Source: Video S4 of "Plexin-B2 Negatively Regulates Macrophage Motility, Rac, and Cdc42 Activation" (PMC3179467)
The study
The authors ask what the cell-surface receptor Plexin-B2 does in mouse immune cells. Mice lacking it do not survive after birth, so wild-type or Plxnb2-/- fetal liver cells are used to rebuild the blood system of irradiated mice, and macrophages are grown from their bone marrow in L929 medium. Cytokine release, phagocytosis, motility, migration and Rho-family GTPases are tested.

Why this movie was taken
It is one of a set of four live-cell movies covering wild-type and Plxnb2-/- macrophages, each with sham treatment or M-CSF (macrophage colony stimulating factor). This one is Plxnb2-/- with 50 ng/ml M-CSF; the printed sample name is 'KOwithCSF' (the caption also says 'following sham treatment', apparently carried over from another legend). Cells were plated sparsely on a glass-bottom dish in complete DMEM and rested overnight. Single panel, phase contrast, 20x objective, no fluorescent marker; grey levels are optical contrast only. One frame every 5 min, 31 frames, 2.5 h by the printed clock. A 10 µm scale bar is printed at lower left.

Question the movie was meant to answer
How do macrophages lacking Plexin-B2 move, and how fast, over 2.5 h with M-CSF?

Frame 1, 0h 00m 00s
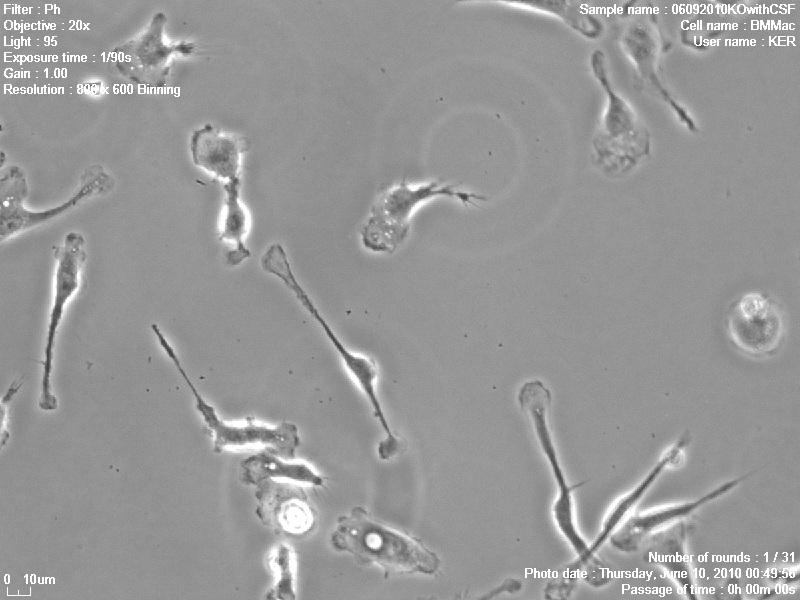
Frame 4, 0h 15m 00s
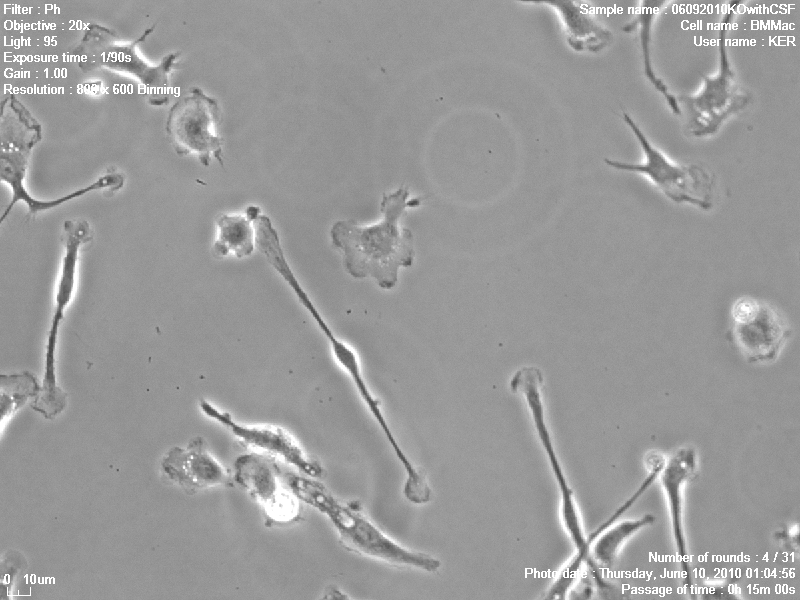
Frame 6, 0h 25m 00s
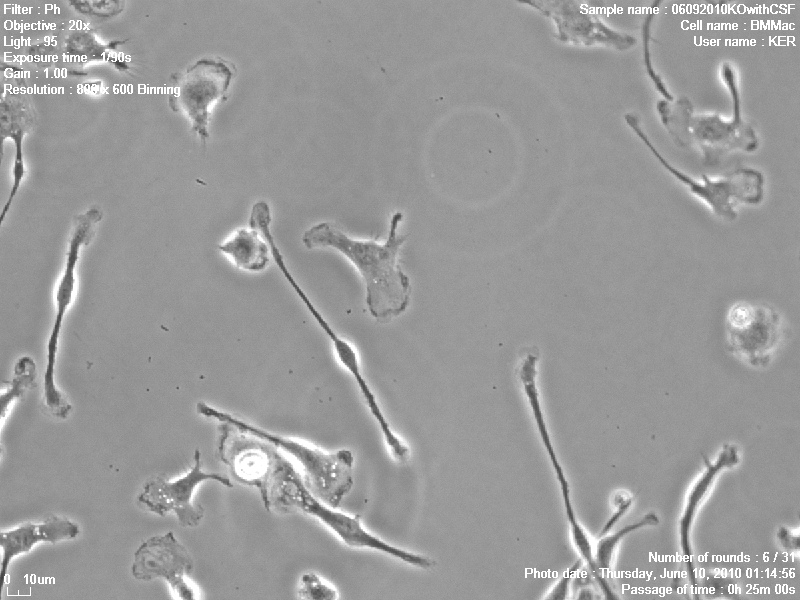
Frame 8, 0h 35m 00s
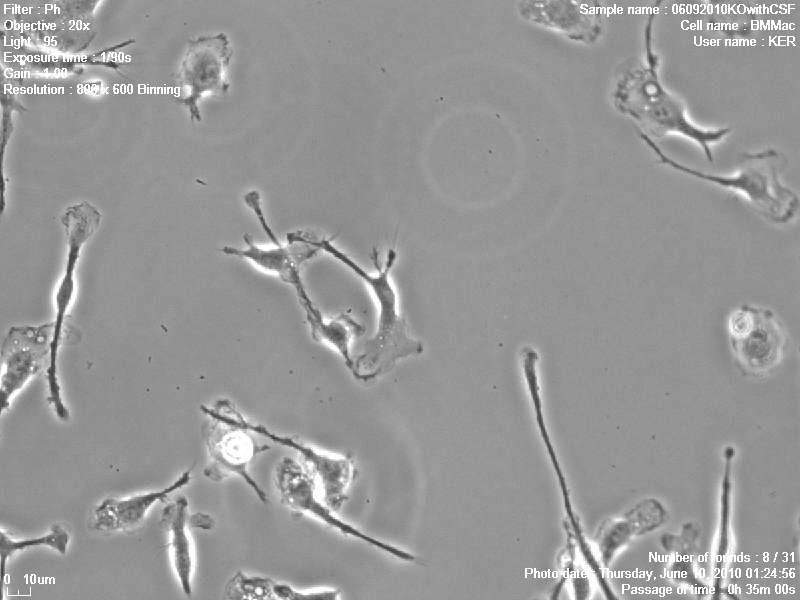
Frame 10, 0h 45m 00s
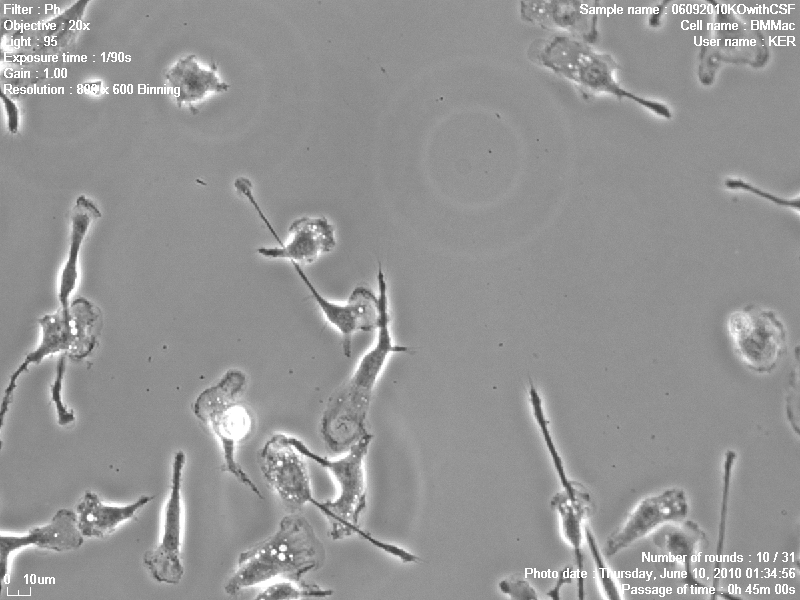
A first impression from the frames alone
A live rounded cell rides on a crawling macrophage for about 95 min, then gets off and spreads. Seen: the bright sphere stays with one carrier through cluster exit, tail release and long travel (frames 1-20). By frame 21 it sits beside the carrier with a dark centre, and by frames 22-23 it is a flat cell with lamellae on most sides. Inference: a viable cell stayed unspread on a phagocyte without being taken up, then found substrate. Alternatives are a held but uneaten partner (failed engulfment), a partly enclosed cell that escaped, a very prolonged mitotic rounding, or late cytokinesis of a joined pair. The background mentions phagocytosis tests but not live-cell carriage. The spreading also argues against a dead cell, which a bright sphere on a macrophage would normally suggest.

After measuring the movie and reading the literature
A round macrophage rides another, then settles
In one event, a round, live macrophage is carried on a crawling macrophage for at least 95 minutes before stepping down and flattening; where it came from was not filmed, and a wild-type movie from the same study shows that a newly divided daughter cell perched on its sister can look much the same.

Where the rider came from and whether it was on top or partly enclosed cannot be tested here: its start was not filmed, and there is no z-stack, membrane label or DNA label. What follows rests on one event.

The event is real. A phase-bright sphere about 15 um across overlies a lamellar macrophage in 20 of 20 frames, through exit from a cluster, changes of its tail and about 110 um of net travel in 95 min. In frame 21 it lies at the carrier's side, its centre turns from bright to dark at the same diameter, and a lamella has appeared. In frames 22-23 it is a flat cell, and later a crawling one. Steps are continuous and no neighbour could have replaced it, so a dead cell or a tracking swap is very unlikely. The pair moved at 1.37 um/min, near the mean of about 1.2 plotted in Fig 5 for this condition.

A more ordinary origin is available. In the wild-type sham movie a macrophage rounds, divides at frame 16, and one daughter overlies its sister as a similar saturated, ringed sphere. About 50 min after division it slips aside, becomes dark-centred and spreads. So the bright ringed look does not require a phagocytic cup. In this field the sphere is absent 21 min before the movie starts, long enough for a division.

The evidence against a sister is substantial. Only 1 of 3 followed divisions gave a perched daughter; the other two gave side-by-side daughters. The rider's usual diameter, 14.8 um, exceeds all four measurements of the perched daughter (13.0-13.9) and is below filmed mothers. The carrier is already well spread in frame 1, carriage lasts twice as long as in wild type, and no midbody is seen. Daughters that stay compact for 95 min in S2 do so on glass with protrusions. I therefore give a perched sister about 40%, an unrelated cell that landed about 35%, and failed engulfment about 15%.

The first reader's claim that the rider was alive and left intact is supported. That it was never taken up is inferred. Nothing ties the event to loss of Plexin-B2: one event here, one shorter relative in wild type, none noticed in the other two motility movies.

The source paper uses the movies for velocity, and neither the text searched nor Figs 5, 7 and 8 mention the event. The nearest paper opened, PMC7758162, reports out-of-plane division with one daughter leaving the substrate. What remains new is a single long macrophage ride of unproved origin.

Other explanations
(1) Unrelated live cell that was loosened or floated (for instance when medium with M-CSF was added between S3 and S4) and landed on a macrophage, about 35%. For: larger than the S1 perched daughter; rounded cells were already present in this field, including a dark-centred one touching a lamellar cell in S3 f24-31. Against: no landing seen; that particular pair lay about 61 um from the rider's frame-1 position and would need 2.9 um/min, above the largest step here (2.4). (2) Failed engulfment, or a partly enclosed cell that escaped, about 15%. For: not excluded without z data. Against: no cup or vacuole resolved, no shrinkage, and similar optics arise in S1 by division. (3) Prolonged mitotic rounding of the rider, about 3%: against, about 15 min to cytokinesis in 3 of 3 divisions, each giving two cells, while the rider leaves as one. (4) One dividing cell throughout, about 4%: against, the carrier migrates with its own body, lamella and tail; persistent attachment of sisters is counted under the main explanation. (5) Dead cell or tracking swap, about 3%: against, continuous steps, an intermediate with dark centre and lamella in frame 21, and no nearby source.

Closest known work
Nearest, opened: PMC7758162. HEK cells lacking IP3 receptors divide out of plane, one daughter staying attached and the other expelled into the medium. Same: a tilted division can leave a daughter off the substrate. Differs: cell type; the passages read do not describe carriage on the sister or re-spreading. What is left as new is one macrophage event with carriage of at least 95 min and about 110 um, whose link to division is unproved. Also opened: PMC4323648, ILK loss tilts HeLa spindles; PMC4786777, integrin beta1 and spindle orientation, no perched daughter in the passages read. Search result only: PMC4669813, Mer tethers apoptotic cells, whereas this rider was alive; PMC5624876, entosis in epithelial tumour cells. Two searches for live-cell carriage by macrophages gave no match.

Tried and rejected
Rider's origin sought in S3, the same field ending 21 min earlier: no such bright sphere. Size test of daughter versus mother: separated the filmed mothers (15.7-17.4 um) from the S1 perched daughter (13.0-13.9 um), but the rider (13.9-15.7, mostly 14.8) falls between, so it did not confirm the sister reading. Texture segmentation merged touching cells and was not used for spread areas. Midbody sought in frames 20-23: only fine contacts, undecided. S6 too dense to score.

